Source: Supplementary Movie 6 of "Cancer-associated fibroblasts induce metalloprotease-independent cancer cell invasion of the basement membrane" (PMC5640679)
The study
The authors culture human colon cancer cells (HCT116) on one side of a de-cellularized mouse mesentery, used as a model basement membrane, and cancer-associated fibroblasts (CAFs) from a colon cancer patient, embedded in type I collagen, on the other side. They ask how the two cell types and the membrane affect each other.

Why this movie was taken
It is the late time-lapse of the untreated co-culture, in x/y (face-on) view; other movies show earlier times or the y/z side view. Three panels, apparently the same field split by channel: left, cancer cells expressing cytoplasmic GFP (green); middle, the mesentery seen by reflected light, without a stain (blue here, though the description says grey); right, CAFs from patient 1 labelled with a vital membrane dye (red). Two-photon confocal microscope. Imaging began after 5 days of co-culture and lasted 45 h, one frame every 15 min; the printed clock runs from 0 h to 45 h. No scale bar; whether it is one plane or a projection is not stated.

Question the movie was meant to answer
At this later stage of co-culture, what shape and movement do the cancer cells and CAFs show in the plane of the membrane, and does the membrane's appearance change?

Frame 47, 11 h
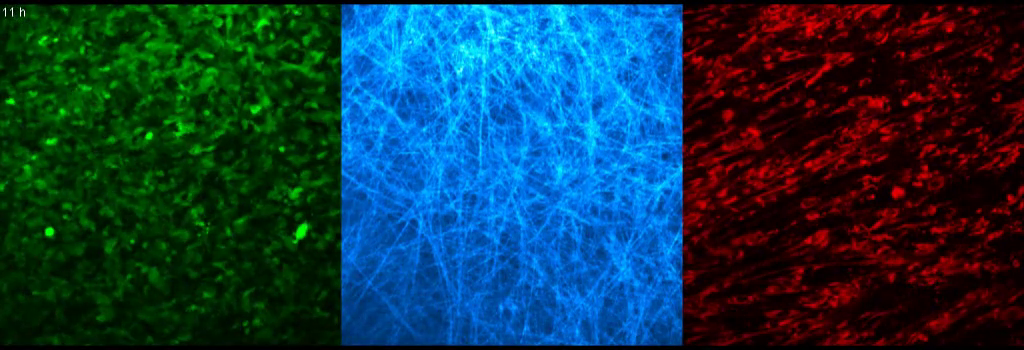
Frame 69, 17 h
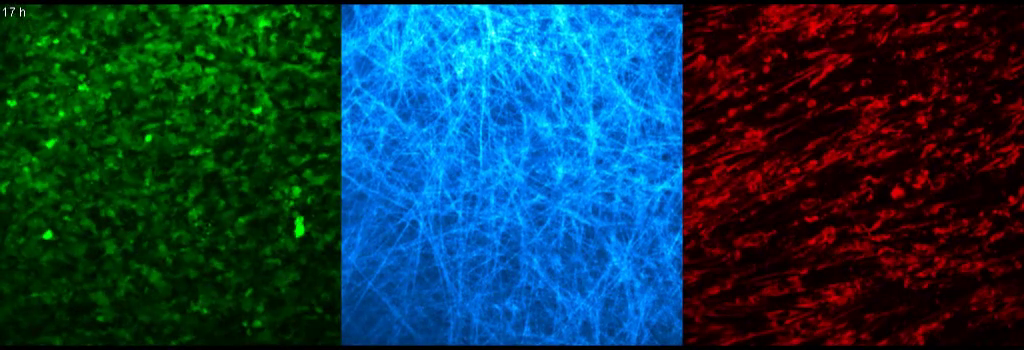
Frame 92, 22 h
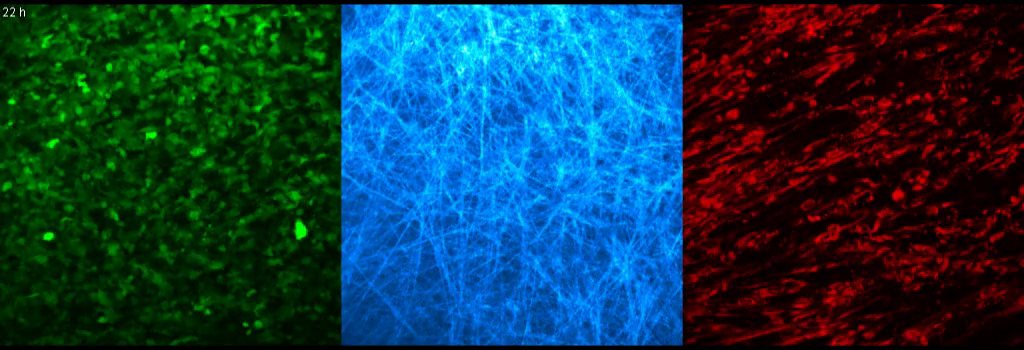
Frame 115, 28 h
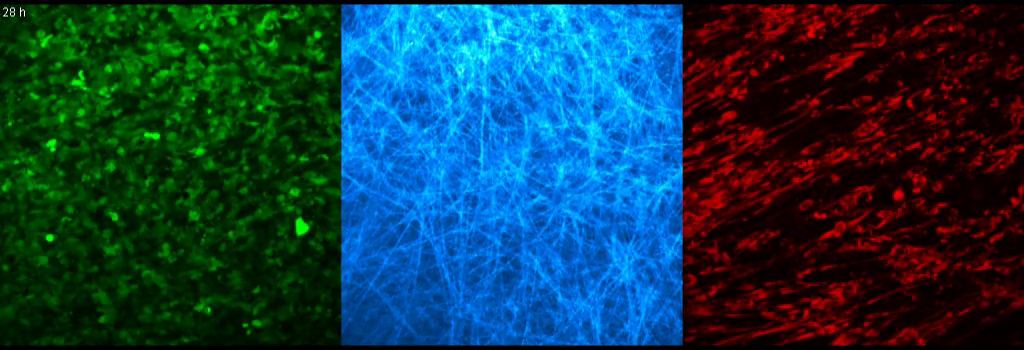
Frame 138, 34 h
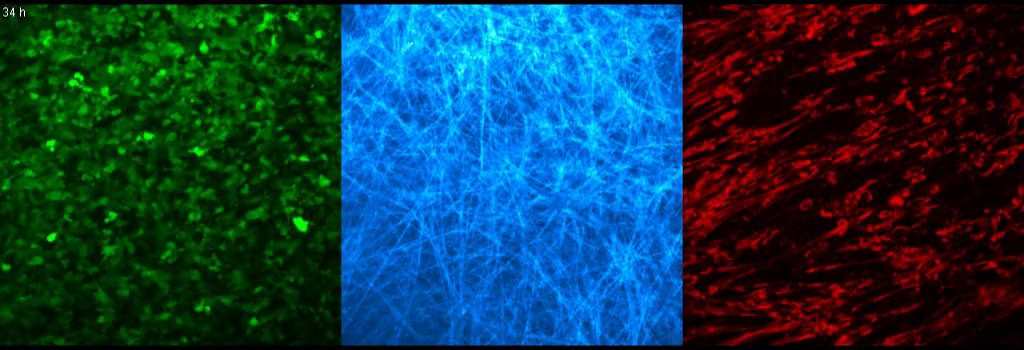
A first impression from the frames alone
The CAF sheet opens a smooth-edged gap that grows, then stops, like a hole in a contractile layer. Seen: a loose sparse area becomes one rounded empty area, mostly between 14 and 30 h. Its border smooths into an arc, and its area then holds. Established: contractile cell sheets can open holes when tension or cell-cell cohesion exceeds adhesion to the substrate, and anchored border cells give concave arcs. Inference: the CAF layer may behave as a tense cohesive sheet, with growth stopping where border cells are well anchored. That would make CAF-free windows a mechanical product of the stroma.

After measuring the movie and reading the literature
One fibroblast gap coincides with invading cancer cells
In one field, one patch of the fibroblast layer emptied over about 15 hours as fibroblasts moved out or faded, and a 3D movie of the same field shows cancer cells filling that patch over the same hours, with cause untested.

What could not be tested comes first. There is no myosin-inhibited movie, no laser cut of the CAF layer, no culture without cancer cells and no raw z-stack. Cause and mechanism are therefore untested, and everything below concerns one gap in one field.

The emptying is real but less clean than reported. Red inside the final outline falls from about 0.9 of the field mean to 0.40 between frames 46 and 136; the largest empty circle grows from about 12 to 22 px in radius, and the border smooths. Drift, dimming and focus do not explain it. Yet a void was already there at frame 1, it is one of several lanes, other windows of the field emptied as much (90th percentile), and it partly refills late.

The tense-sheet reading is not supported. In kymographs, one CAF streak leaves to the left, one to the right, and others fade in place, while the borders across the axis hardly move. The right-hand streak's outward move could be read as an edge retreating on that side, so slow tension is not excluded.

The reader's refutation test asked what lies at other depths. Supplementary Movie 3, seen from the CAF side, registers to this field (0.33 on held-out frames, at most about 0.11 for seven wrong orientations). In it, green cancer cells cover 5% of the outline at frame 61, 19% at 97 and 33% at 133; the field reaches 3.5%, and the gap ranks first of 1,369 overlapping patches. Bright green also gathers there in the face-on movie. That these cells lie below the membrane is inferred from the viewing side.

Several measurements limit this. Green in the outline was already 3.1% against 0.3% in the field at frame 1, so unmasking or early presence is possible. The half-times of red loss and green gain (frames 101 and 97) cannot be ordered. Across patches of the face-on movie red loss and bright-green gain are unrelated (r = 0.03); field-wide coupling with Movie 3 is weak (r = -0.25). The darkest other area lost CAF signal with almost no green. CAFs can thus thin without cancer cells, and coincidence remains a strong rival.

The paper, in the passages and figure read, reports CAF coordination, membrane gaps and translocation, not this gap. The nearest paper opened, on smooth-muscle holes (PMC10008632), has retracting edges. In Movie 4 an early smooth-edged gap closes, so 'opens and holds' repeats in 0 of 1.

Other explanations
A. Tense cohesive sheet opening a hole (first reader). For: smooth concave border, solidity 0.9; CAFs are contractile (paper); the right-hand streak moves outward by about 20 px, which one could read as an edge retreating on that side. Against: the left border streak stays nearly fixed until about frame 140 and the borders across the axis hardly shift; mean flow left of the gap points toward it (+0.37 px/h), not away, although flow in sparse areas is rough; membrane under the gap moves no more than elsewhere. Not excluded; 0.15.
B. Ordinary streaming and density fluctuation of aligned CAFs, with the cancer cells there by coincidence. For: many lanes, alignment 0.36 to 0.42; void present at frame 1; patch-level r = 0.03; another dark area without green; Movie 4 gap closes. Against: first of 1,369 for green at this gap. 0.35.
C. CAFs moved out of the imaged depth; plane or projection is unstated. Against: Movie 3 shows green, not red, in the outline. 0.1.
D. Unmasking: cancer cells already there, hidden by CAFs in the Movie 3 rendering. For: 3.1% green at frame 1 and simultaneous half-times. Against: bright green also increases in the x/y green panel; the dark control shows none, but it is mostly one area and less dark (24-26 v 18 grey levels). 0.25 for explaining most of the rise.
E. Bleaching, drift or focus. Unlikely as the main cause; fading of single cells could be dye loss, death or depth change.
(Rivals overlap and need not sum to 1.)

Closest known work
PMC10008632 (opened in passages) is the nearest paper opened: smooth-muscle sheets open contractility-driven holes with retracting edges (peak about 150 um/h), a parabolic profile, then stabilise; blebbistatin inhibits the later clusters. Same: a hole in a contractile cell layer. Differs: at this gap cells leave singly and most borders stay.
PMC5640679 (source, opened in passages): invasion to the CAF side and CAF coordination; not the CAF-layer gap or its co-location.
PMC8337086 (abstract opening only): ovarian cancer cells invade an aligned mesothelial layer, which retracts; defects alter local density. Probably the nearest in kind, but not opened. 
PMC13469578, PMC10869726, PMC6589087, PMC10618488 (abstract openings only): spontaneous holes in monolayers; fibroblast and cancer-cell segregation; heterotypic repulsion; CAF compression of cancer cells.
Left as new: only that, in one field, one CAF-layer gap coincides in place and time with cancer cells appearing on the CAF side of a basement membrane.

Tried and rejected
Red-green anticorrelation within the x/y movie: r = -0.10 (p = 0.03, frames 45-60 to 130-145), not significant over the whole movie. Patch-level red loss against bright-green gain: r = 0.03. Locating Movie 7: best slab x about 245 (0.45-0.46 v about 0.40 for others), raw matches ambiguous, so not used for the gap; a check returned nothing. First Movie 3 rectification on the box's bottom face was weak (0.12 v 0.09), replaced by a fitted plane checked on held-out frames. Membrane thinning under the gap: none. Order of CAF exit and cancer-cell arrival: not resolved. The other large dark gap, at the right edge of the field, was not measured for green.

